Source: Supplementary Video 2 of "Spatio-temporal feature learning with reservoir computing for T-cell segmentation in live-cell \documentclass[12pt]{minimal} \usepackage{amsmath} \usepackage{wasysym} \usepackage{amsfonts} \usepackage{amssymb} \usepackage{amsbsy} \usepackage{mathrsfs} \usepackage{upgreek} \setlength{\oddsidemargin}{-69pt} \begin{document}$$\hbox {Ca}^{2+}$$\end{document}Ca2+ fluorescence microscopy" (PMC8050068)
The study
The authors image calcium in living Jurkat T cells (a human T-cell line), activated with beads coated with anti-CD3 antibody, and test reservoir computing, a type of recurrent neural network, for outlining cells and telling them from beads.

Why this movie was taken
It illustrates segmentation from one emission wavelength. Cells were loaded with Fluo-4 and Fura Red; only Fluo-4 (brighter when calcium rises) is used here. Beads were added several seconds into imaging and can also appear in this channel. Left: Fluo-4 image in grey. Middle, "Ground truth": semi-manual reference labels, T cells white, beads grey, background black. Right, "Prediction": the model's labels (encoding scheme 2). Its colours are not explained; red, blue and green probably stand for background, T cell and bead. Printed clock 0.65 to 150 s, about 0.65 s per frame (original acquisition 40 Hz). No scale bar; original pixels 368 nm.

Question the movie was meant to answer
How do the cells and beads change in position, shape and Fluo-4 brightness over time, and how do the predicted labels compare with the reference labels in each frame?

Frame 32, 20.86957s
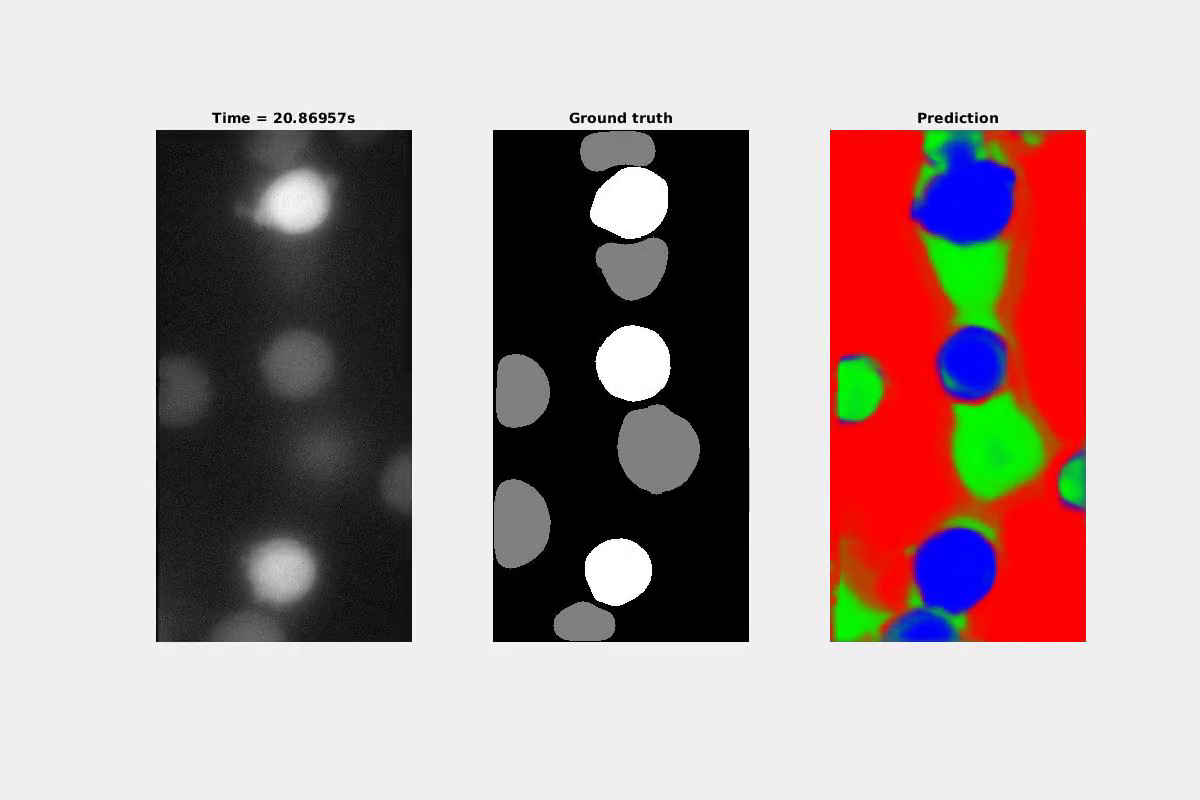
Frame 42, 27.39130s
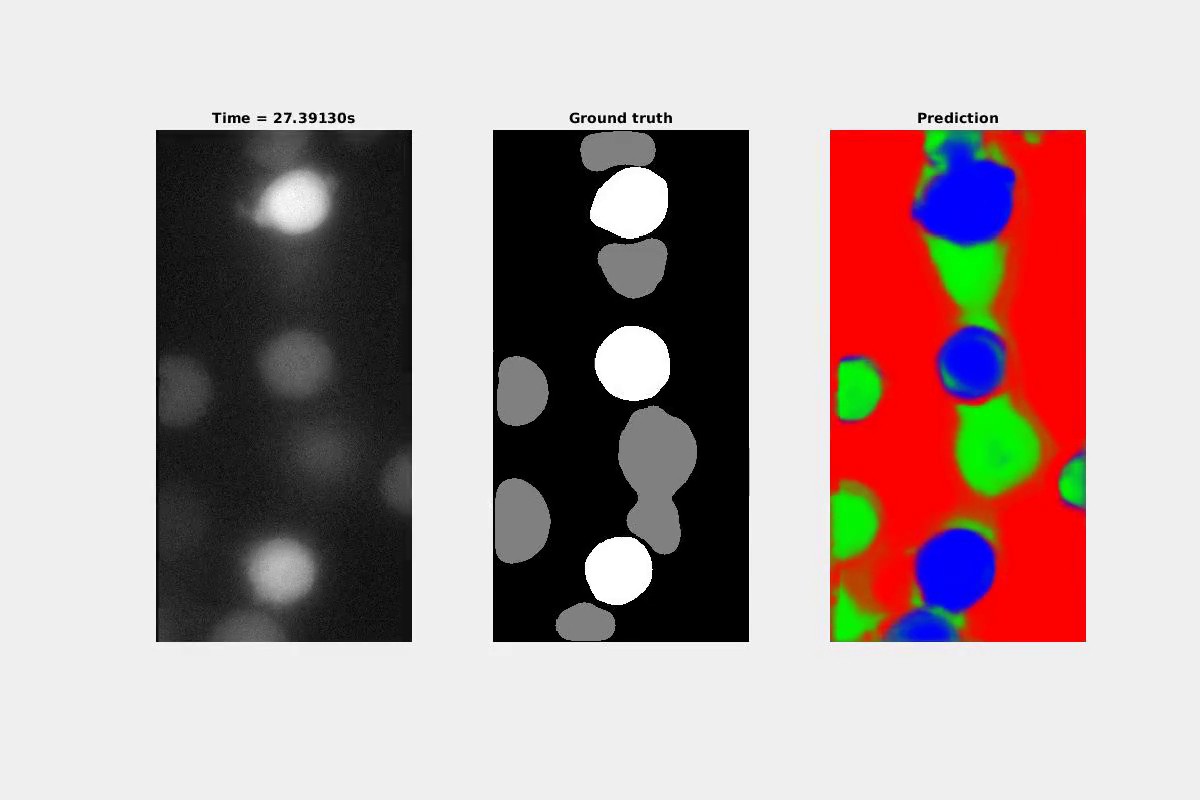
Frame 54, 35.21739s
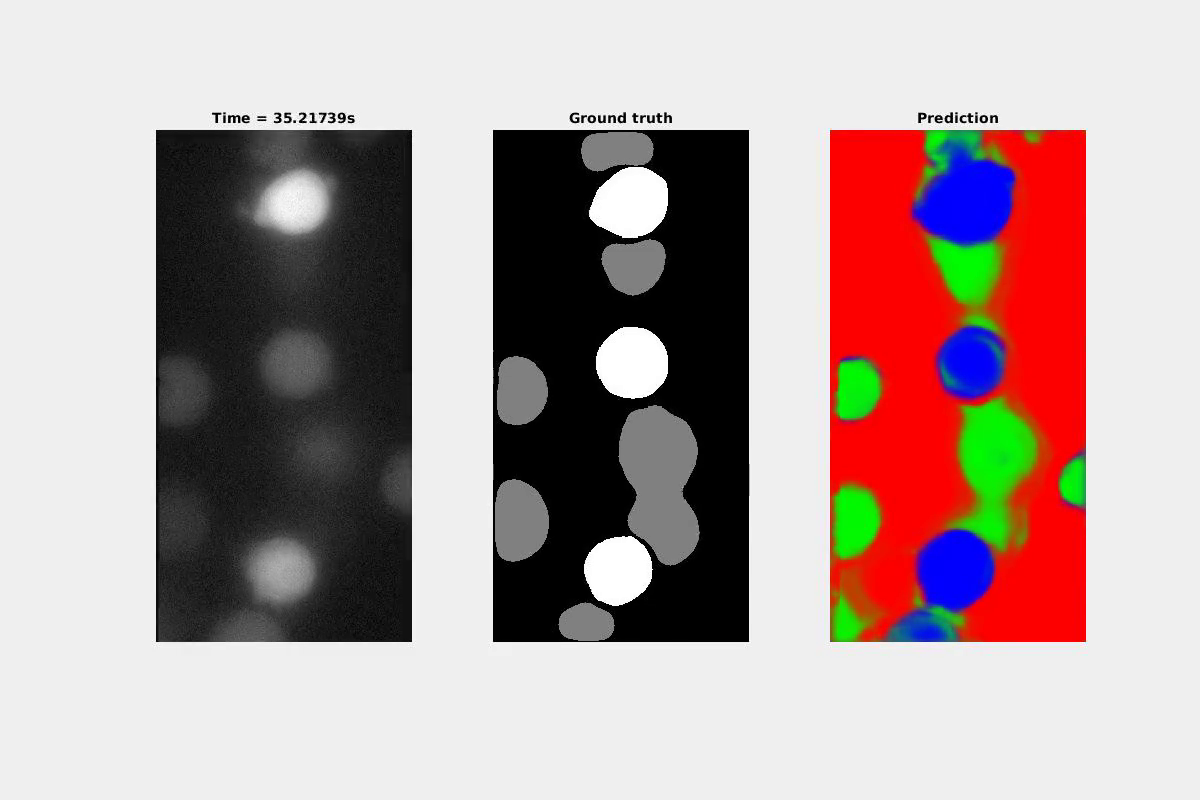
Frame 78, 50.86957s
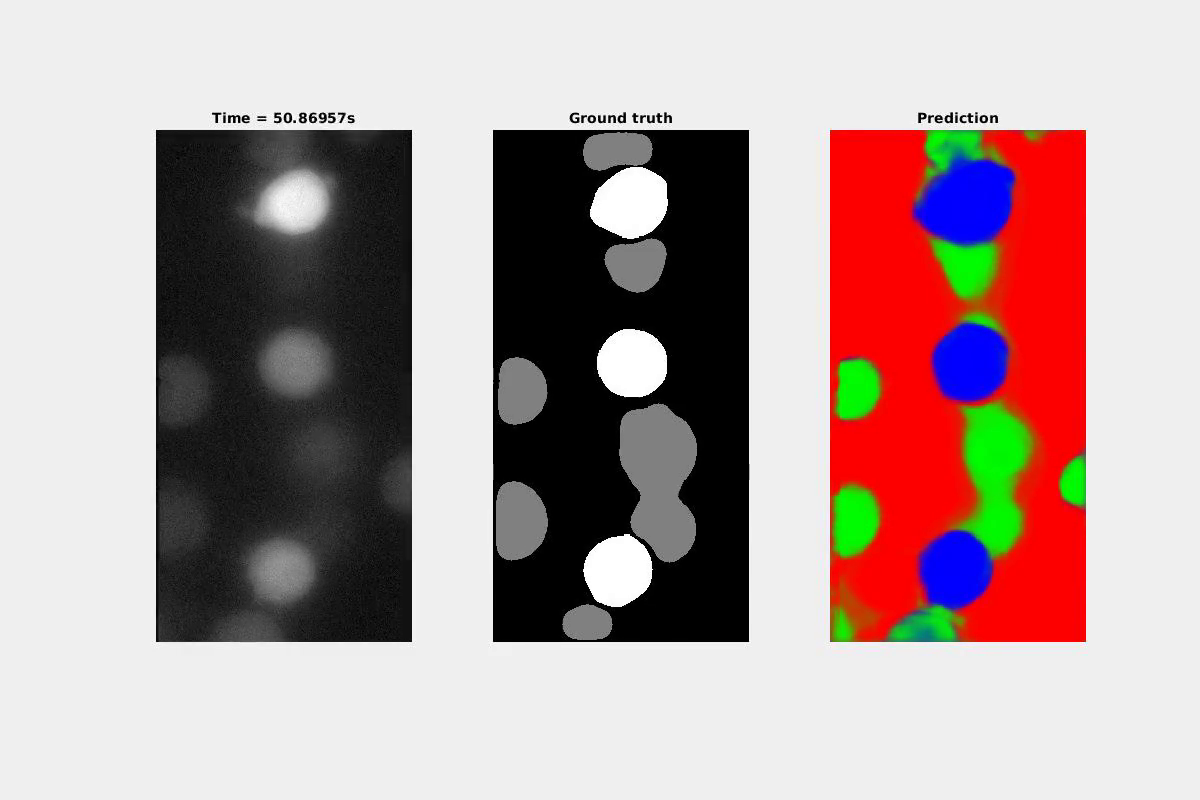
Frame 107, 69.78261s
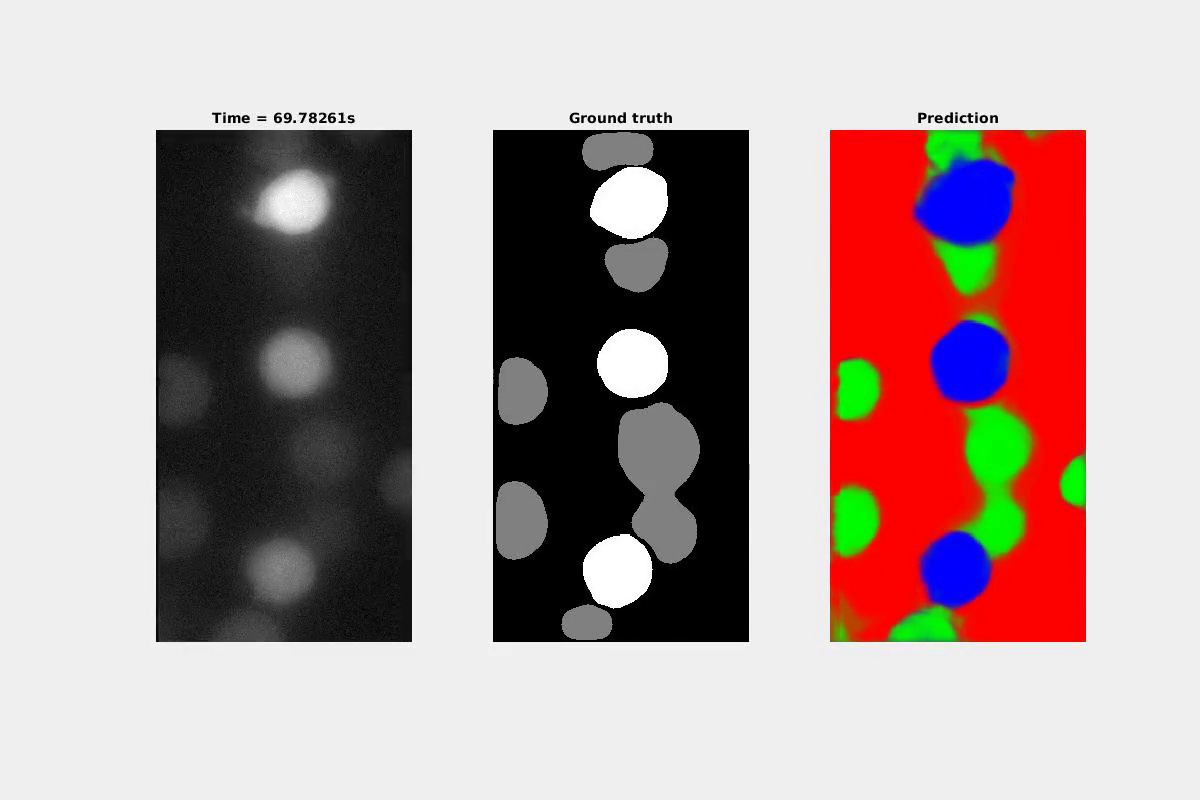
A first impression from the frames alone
A calcium rise in the upper cell may be hidden by display scaling, showing up as a shared fading of beads. The notes measure established beads fading by about a quarter between roughly 20 and 90 s and then stopping, while the upper cell stays at the top of the grey scale. If each frame is scaled to its brightest cell, a rise of about one third in the upper cell would make constant beads appear to fade by that amount. The fade would stop when the upper cell reached a plateau, close to when the middle cell flattens. Simple bleaching of the beads would not obviously stop then, though a fast-bleaching component could. If this is right, two cells rise rather than one, the middle cell's true gain is larger than about 1.9-fold, and the lower cell's loss is smaller than two thirds. The scaling is inferred. The outer protrusion dims somewhat more than the beads, so scaling would not explain all of its change.

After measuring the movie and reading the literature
Upper cell's calcium rise is hidden by display
In this one recording the upper T cell brightens after beads arrive, as the paper's own Figure 4 shows, but the movie hides it because each frame appears rescaled to that cell and probably averaged with all the frames before it.

When anti-CD3 beads land among these three Jurkat cells, two of the three raise their Fluo-4 signal and the third only fades. The movie shows just one rise because the upper cell is held at white. The first reader guessed a hidden rise there. That is right, and the authors already plot it.

Two cautions first. Raw counts and Fluo-4/Fura Red ratios are not available, so calcium as the cause is untested here. And one test went against my reading of the display: background noise stays constant and independent between frames, which simple averaging does not predict.

In the pixels, the upper-cell core stays at 232-235 grey from frame 5 onward, with almost no clipping. Five of five established beads fade by 17-30% between 21 and 89 s, then stop. The protrusion fades less (12%), contrary to the first reader's note.

Fig. 4, from the same field, shows the upper cell climbing by about half between 12 and 33 s, holding to about 62 s, then falling by more than half. A display that turns this into a flat line must follow that cell frame by frame. Per-frame scaling is therefore very likely, though I found no text that states it.

Scaling alone does not explain the movie. In Fig. 4 the middle cell jumps within about 8 s and later decays; in the movie it climbs for about 40 s and stays up. If each frame is the mean of everything since the start, scaled to the upper cell, hand-read Fig. 4 curves predict the movie much better: for 5 of 5 objects, in 100 of 100 perturbed readings. Undoing the mean returns the middle cell's sharp step and abrupt bead arrivals, with the right shapes but amplitudes from 0.95 to 1.7 times Fig. 4. For the two cells a long exponential memory is nearly as good. I put long averaging at about 80%, for this movie only.

The first interpretation then splits. Upper cell rises: right. Middle cell gains more than 1.9-fold: right, about 2.8-fold in Fig. 4. Beads constant: wrong, since they lose about half between 20 and 90 s; only their running mean is steady. Fade ends as the upper cell plateaus: wrong, since that plateau spans about 33-62 s. Smaller loss in the lower cell: wrong, since Fig. 4 shows roughly three quarters or more.

Varied Jurkat responses to anti-CD3 are known (PMC3893272). The biology is ordinary and in the source paper. What remains is a caution against reading calcium timing from this movie.

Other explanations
1. First reader's version, constant beads plus instantaneous autoscaling: about 5%. For: upper cell pinned; fade size matches. Against: Fig. 4 beads fall to about x0.53 over 20-90 s; the upper plateau starts near 33 s, not 90 s; scaling alone fits worse for 5 of 5 objects.
2. Fixed display, beads losing signal and a flat upper cell: <3%. For: beads do lose signal. Against: Fig. 4 shows the upper cell rising by half then falling by more than half, while the movie is flat within about 0.3%.
3. Saturation of the upper cell: <3%. Against: core near 234, few pixels at 255, and it would not dim the other objects.
4. Scaling plus long exponential memory: about 10-15%. For: 80 s fits the two cells nearly as well. Against: worse for 3 of 3 beads in 100 of 100 perturbations.
5. Some other undocumented processing of the movie: about 5-10%. For: the unexplained constant noise.
6. Upper-cell Fluo-4 rise not from calcium (focus, stray light): about 10%. Against: Fura Red looks dimmer at 25-50 s than at 10 s in Fig. 3 while Fluo-4 is bright, but snapshots may be scaled and bleaching also dims Fura Red.

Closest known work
PMC8050068 (source; opened): Fig. 4 plots the upper-cell rise itself; same cells. It does not mention the movie's display processing. PMC3893272 (opened in passages), nearest other paper: anti-CD3-stimulated Jurkat cells give calcium traces differing in onset, amplitude and pattern, including sharp rise with sustained elevation and cells without a response; same biology, but Indo-1 on coated surfaces instead of Fluo-4 and beads. PMC10641176 (abstract only, not opened): calcium oscillations in Jurkat cells. PMC8906516 (abstract only, not opened): model of early TCR/CD3 calcium microdomains. Left as new: no biology; only the caution that this movie's panel is not instantaneous Fluo-4.

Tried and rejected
First crop included grey figure margin and gave a false constant 99th percentile; redone. Shared flicker as a test of scaling: correlations 0.55-0.72 among cells, 0.2-0.4 with beads, near zero with the frame maximum; suggestive at best, and the last speaks against simple scaling to the brightest pixel. Noise as a test of averaging: came out against a plain running mean. Noise control: page margin sd 0; the box meant as black mask crossed the moving mask and was not usable. Boxcars of 10-100 s and exponentials of 5-80 s compared; a 150 s boxcar is almost the same as the running mean. De-averaged curves rise at the last few seconds, an edge artefact. Searches found nothing closer.

